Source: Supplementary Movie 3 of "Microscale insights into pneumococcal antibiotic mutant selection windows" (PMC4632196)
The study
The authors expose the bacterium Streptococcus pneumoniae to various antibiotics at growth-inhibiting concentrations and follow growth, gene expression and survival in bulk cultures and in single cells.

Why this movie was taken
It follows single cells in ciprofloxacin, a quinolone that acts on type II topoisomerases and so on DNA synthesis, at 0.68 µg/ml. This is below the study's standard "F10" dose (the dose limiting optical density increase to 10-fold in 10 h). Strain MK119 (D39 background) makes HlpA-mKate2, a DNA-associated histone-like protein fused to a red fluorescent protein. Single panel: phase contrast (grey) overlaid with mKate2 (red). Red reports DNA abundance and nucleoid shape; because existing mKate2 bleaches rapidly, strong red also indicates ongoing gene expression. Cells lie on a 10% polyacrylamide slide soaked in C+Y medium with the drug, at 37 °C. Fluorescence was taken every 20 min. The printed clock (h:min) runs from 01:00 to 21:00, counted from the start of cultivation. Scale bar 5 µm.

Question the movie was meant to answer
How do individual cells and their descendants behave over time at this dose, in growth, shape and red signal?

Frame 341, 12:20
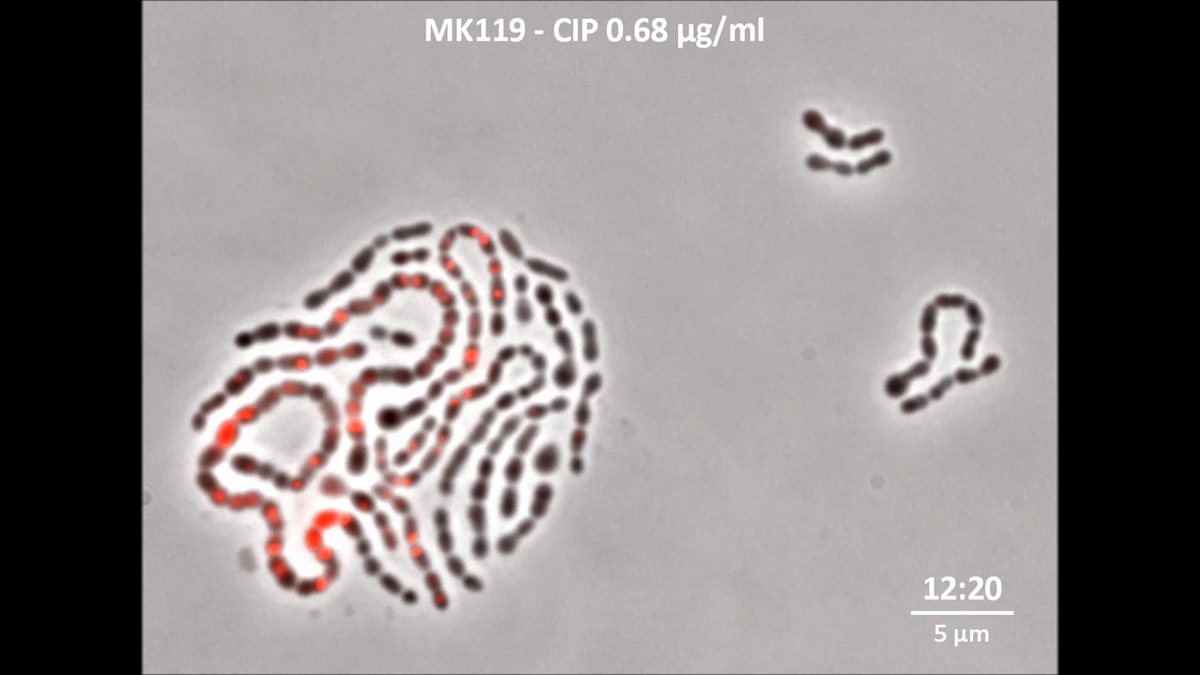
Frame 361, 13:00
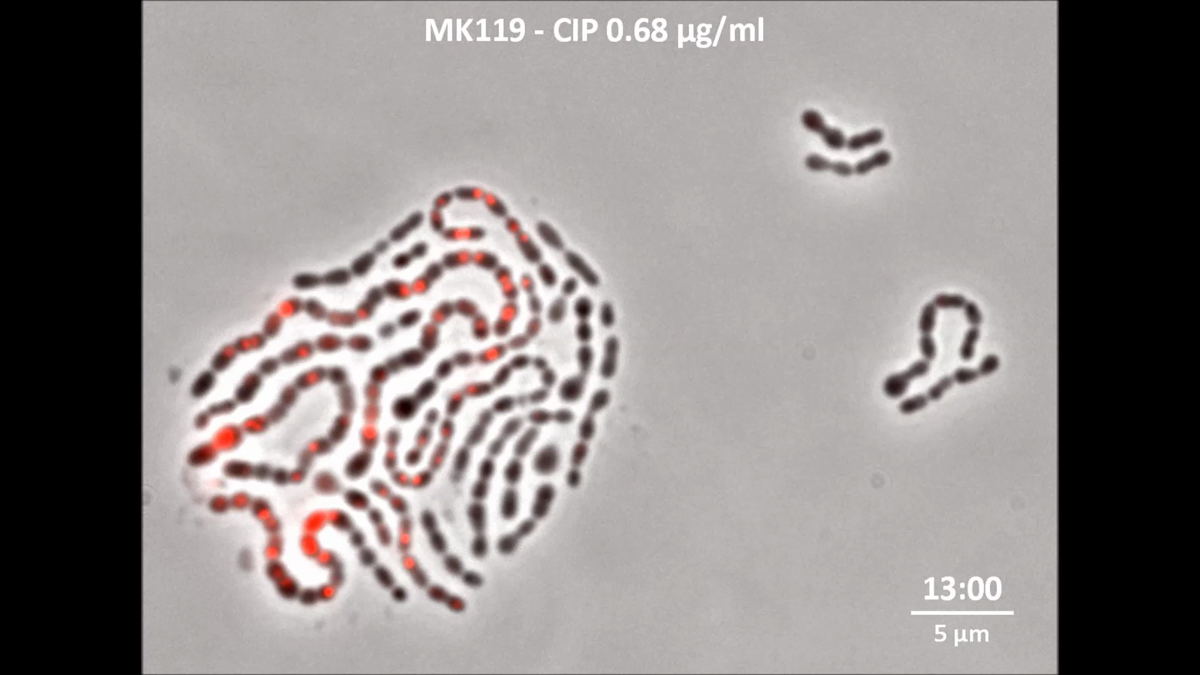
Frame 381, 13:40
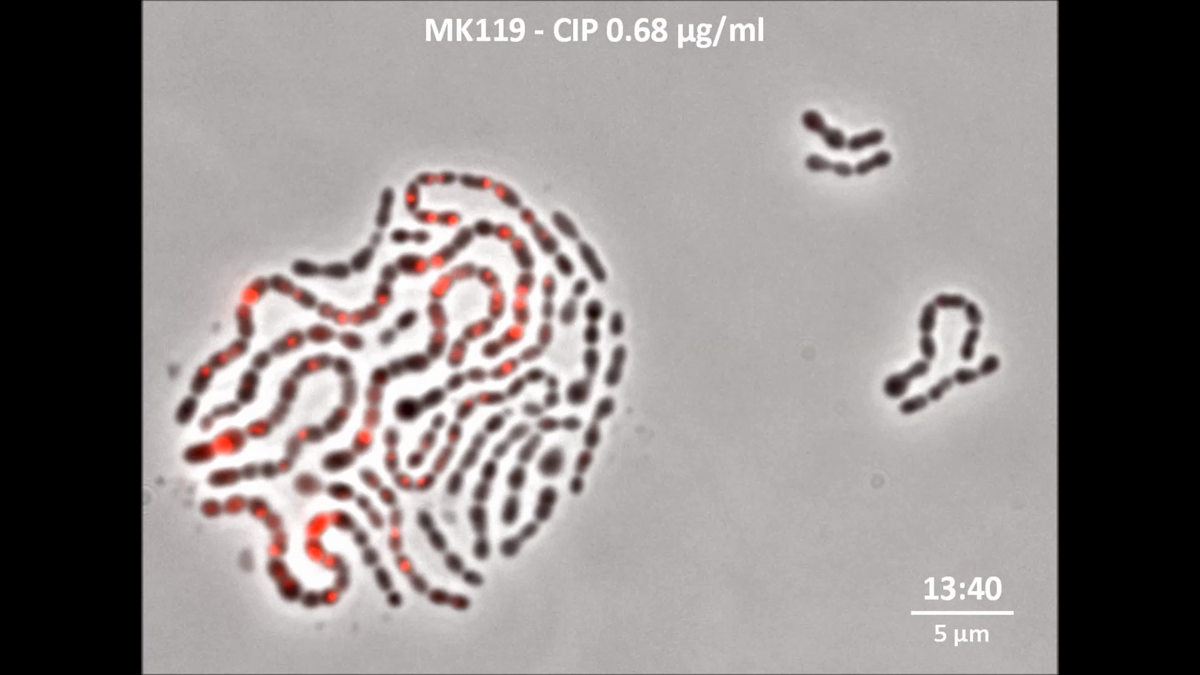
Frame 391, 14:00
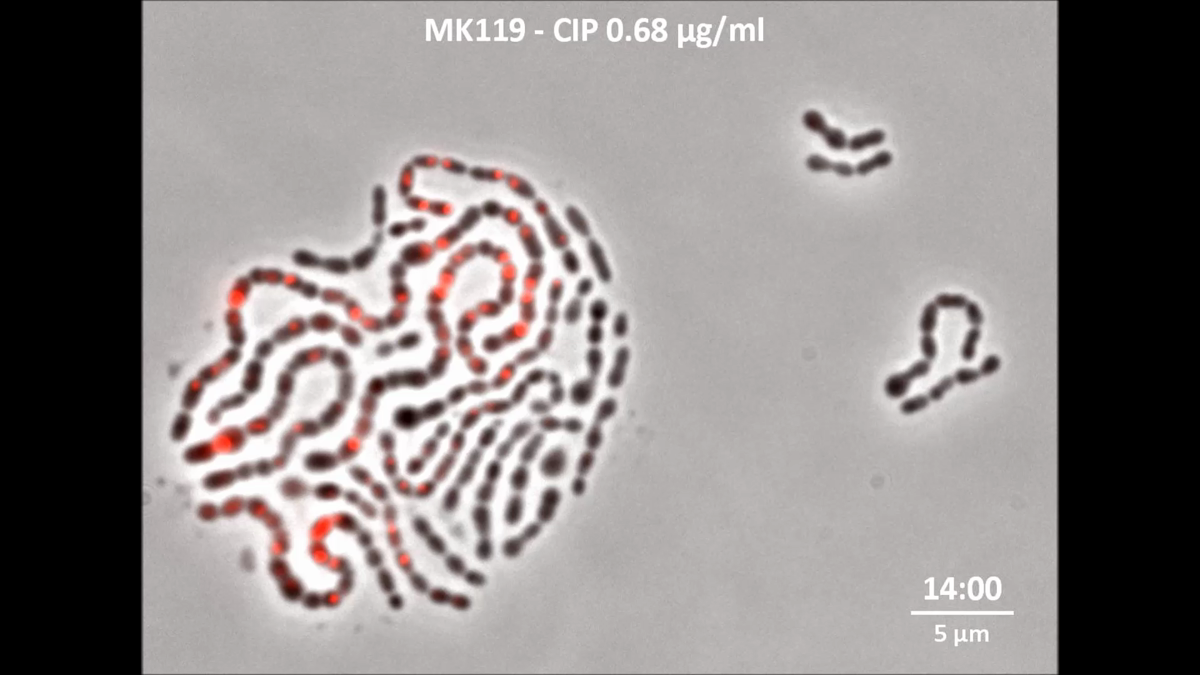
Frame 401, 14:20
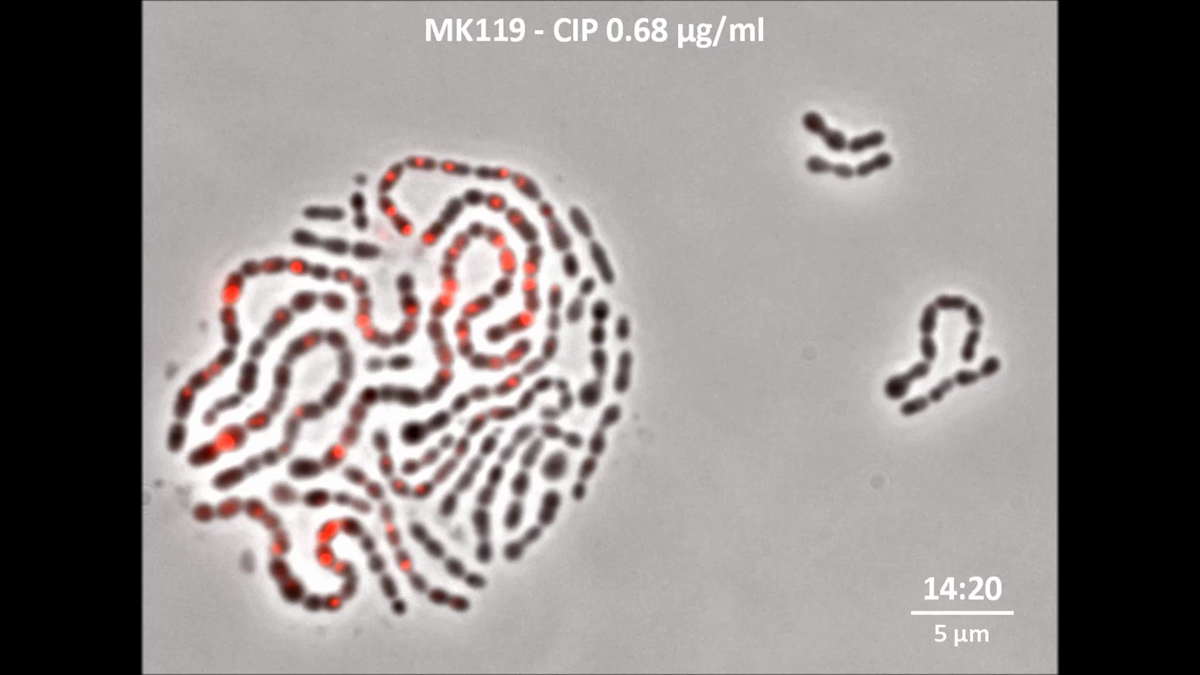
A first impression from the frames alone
Recovered sub-lineages arrest again, so active growth passes from one small sub-lineage to another. Seen: chains that were bright and lengthening at about 11:20 to 13:40 are dim and change little later. The C-shaped chain formed in the 14:20 break grows until about 17:00, then keeps nearly the same outline and size to 21:00 while most of its cells dim. Strong HlpA-mKate2 and fast lengthening appear mainly in the inner loop by 14:00 to 16:20 and in the spiralling chains by 19:00 to 21:00, although some marginal cells also brighten late. The notes describe recovery and lysis but not a second arrest of recovered descendants. Inference: recovery may last only a few generations, for example through dilution of a protective state or gradual accumulation of new breaks. That would argue against one stable, fully resistant mutant clone. Local nutrient limits or crowding could also contribute.

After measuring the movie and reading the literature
Drug-surviving bacterial chains stall while sister chains grow
In one colony of pneumococci growing in a low dose of ciprofloxacin, two measured chains that had kept growing after their neighbours stopped also came to a halt hours later, while other chains in the same colony went on growing and the colony lengthened at a steady, not accelerating, rate.

Pneumococci in mildly inhibitory ciprofloxacin were filmed for 20 h. Two isolated groups stopped within hours, while one merged colony kept expanding. The question was whether the late-growing chains of that colony later stopped too. No drug-free or unilluminated colony of this strain, and no second colony at this dose, is available, so the cause cannot be tested and everything below concerns one colony.

Two of two chains measured did stop. The C-shaped chain lengthened from 155 to 276 pixels between 14:40 and 17:20, slowing gradually, then stayed at 272-284 until 21:00 while its red signal fell from 51 to 26 over the whole period. Two of its cells turned pale with diffuse red. The bright lower-left edge chain elongated at 0.35 per hour at 11:40 and was still by 15:40. Other chains lengthened meanwhile, including the spiralling ones, though their measured strain was uneven. The method reads zero on the isolated groups, and length, unlike red, does not suffer from bleaching.

Total chain length rises along a straight line from 11:00 to 19:40, not exponentially. The length growing at any time is smallest at 6:00-8:00, recovers by about 12:00, and is then roughly level, with a late rise at stricter thresholds, while the colony doubles. This suggests that arrest nearly balances multiplication.

Two parts of the first reading need trimming. A second arrest is not shown: ancestors of the C chain slowed but mostly kept elongating around 8:00-9:20; those of the lower-left chain may have paused, on few tracked points; and some stretch of the colony grew in all eight maps from 6:40 to 9:40. A hand-over between sub-lineages may be branches of one active lineage stopping at different times. The argument against a fully resistant clone holds only for the chains that stopped.

Crowding fits poorly: one chain stopped at the open edge, and rim cells grow less often than inner ones, although the rim also holds cells that arrested early. Drug-free colonies of another strain grow much larger. Light damage remains open. At the F10 dose there is no late growth.

The paper mentions greater heterogeneity below F10 and prints stills of this field. Arrest of E. coli lineages in sub-lethal ciprofloxacin is published, as is linear growth from balanced division and death under kanamycin. This is a pneumococcal case of known behaviour: real and unremarked in the passages read, but not new in kind.

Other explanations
1. Crowding or nutrient limits (about 15%). For: the C chain is enclosed, and rim cells alone do not prove good supply. Against: the lower-left chain stops on the open edge; in five frames growing cells are rarer at the rim (3-10%) than deeper in (14-26%), although the rim also holds the cells that arrested early, so this test is confounded; isolated arrested groups have free space; drug-free colonies of another strain are far larger by 5 h.

2. Light damage from repeated 2 s excitation, added to the drug (about 15%). For: only this strain was illuminated, and chains that stopped had been bright. Against: nothing measured; there is no dark control. Open.

3. A stable mutant with full resistance (below 5% for the two chains that stopped). Against: they stopped. Not excluded: a mutant of partial resistance, or one in a branch still growing at 21:00.

4. Artefact: bleaching, focus, drift, repeated frames (about 5%). Against: length is taken from phase contrast; still groups read zero strain; C is flat while neighbours move. Dimming alone would not count, because mKate2 bleaches.

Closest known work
PMC12759072 (opened by search terms), nearest: E. coli in a mother machine at sub-lethal ciprofloxacin. Some lineages keep growing, others filament and resume, others stop for good; survival curves over 12 h. Same: gradual, heterogeneous arrest at a sub-lethal dose. Differs: E. coli, constant flow, only the mother cell followed. Left as new: the same behaviour seen among branches of one pneumococcal colony, over 20 h.

PMC6380804 (opened by search terms): E. coli with kanamycin. At the MIC total cell number rises linearly while live number stays constant. Same: linear total growth and a roughly level active pool. Differs: drug class, species, bulk counts.

PMC11633386, PMC12464320, PMC9769771 (pneumococcal fluoroquinolone persisters) and PMC12074638: search openings only, not opened.

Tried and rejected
Full-resolution optical flow was too slow; half resolution was used. Area from a simple threshold included the black border and was replaced by skeleton length. Red as a growth measure was dropped: it predicts local elongation only weakly (Spearman 0.18-0.30). A hand-over of growth between sub-lineages was not shown: tracers still at the start later exceed 0.1/h in 2-13% of cases, partly noise, so reactivation cannot be told from descent within active chains. That all late growers had first arrested was not supported. The second box in a check was first taken for the upper-left loops; its coordinates cover the C chain, so it is not counted as a separate branch.

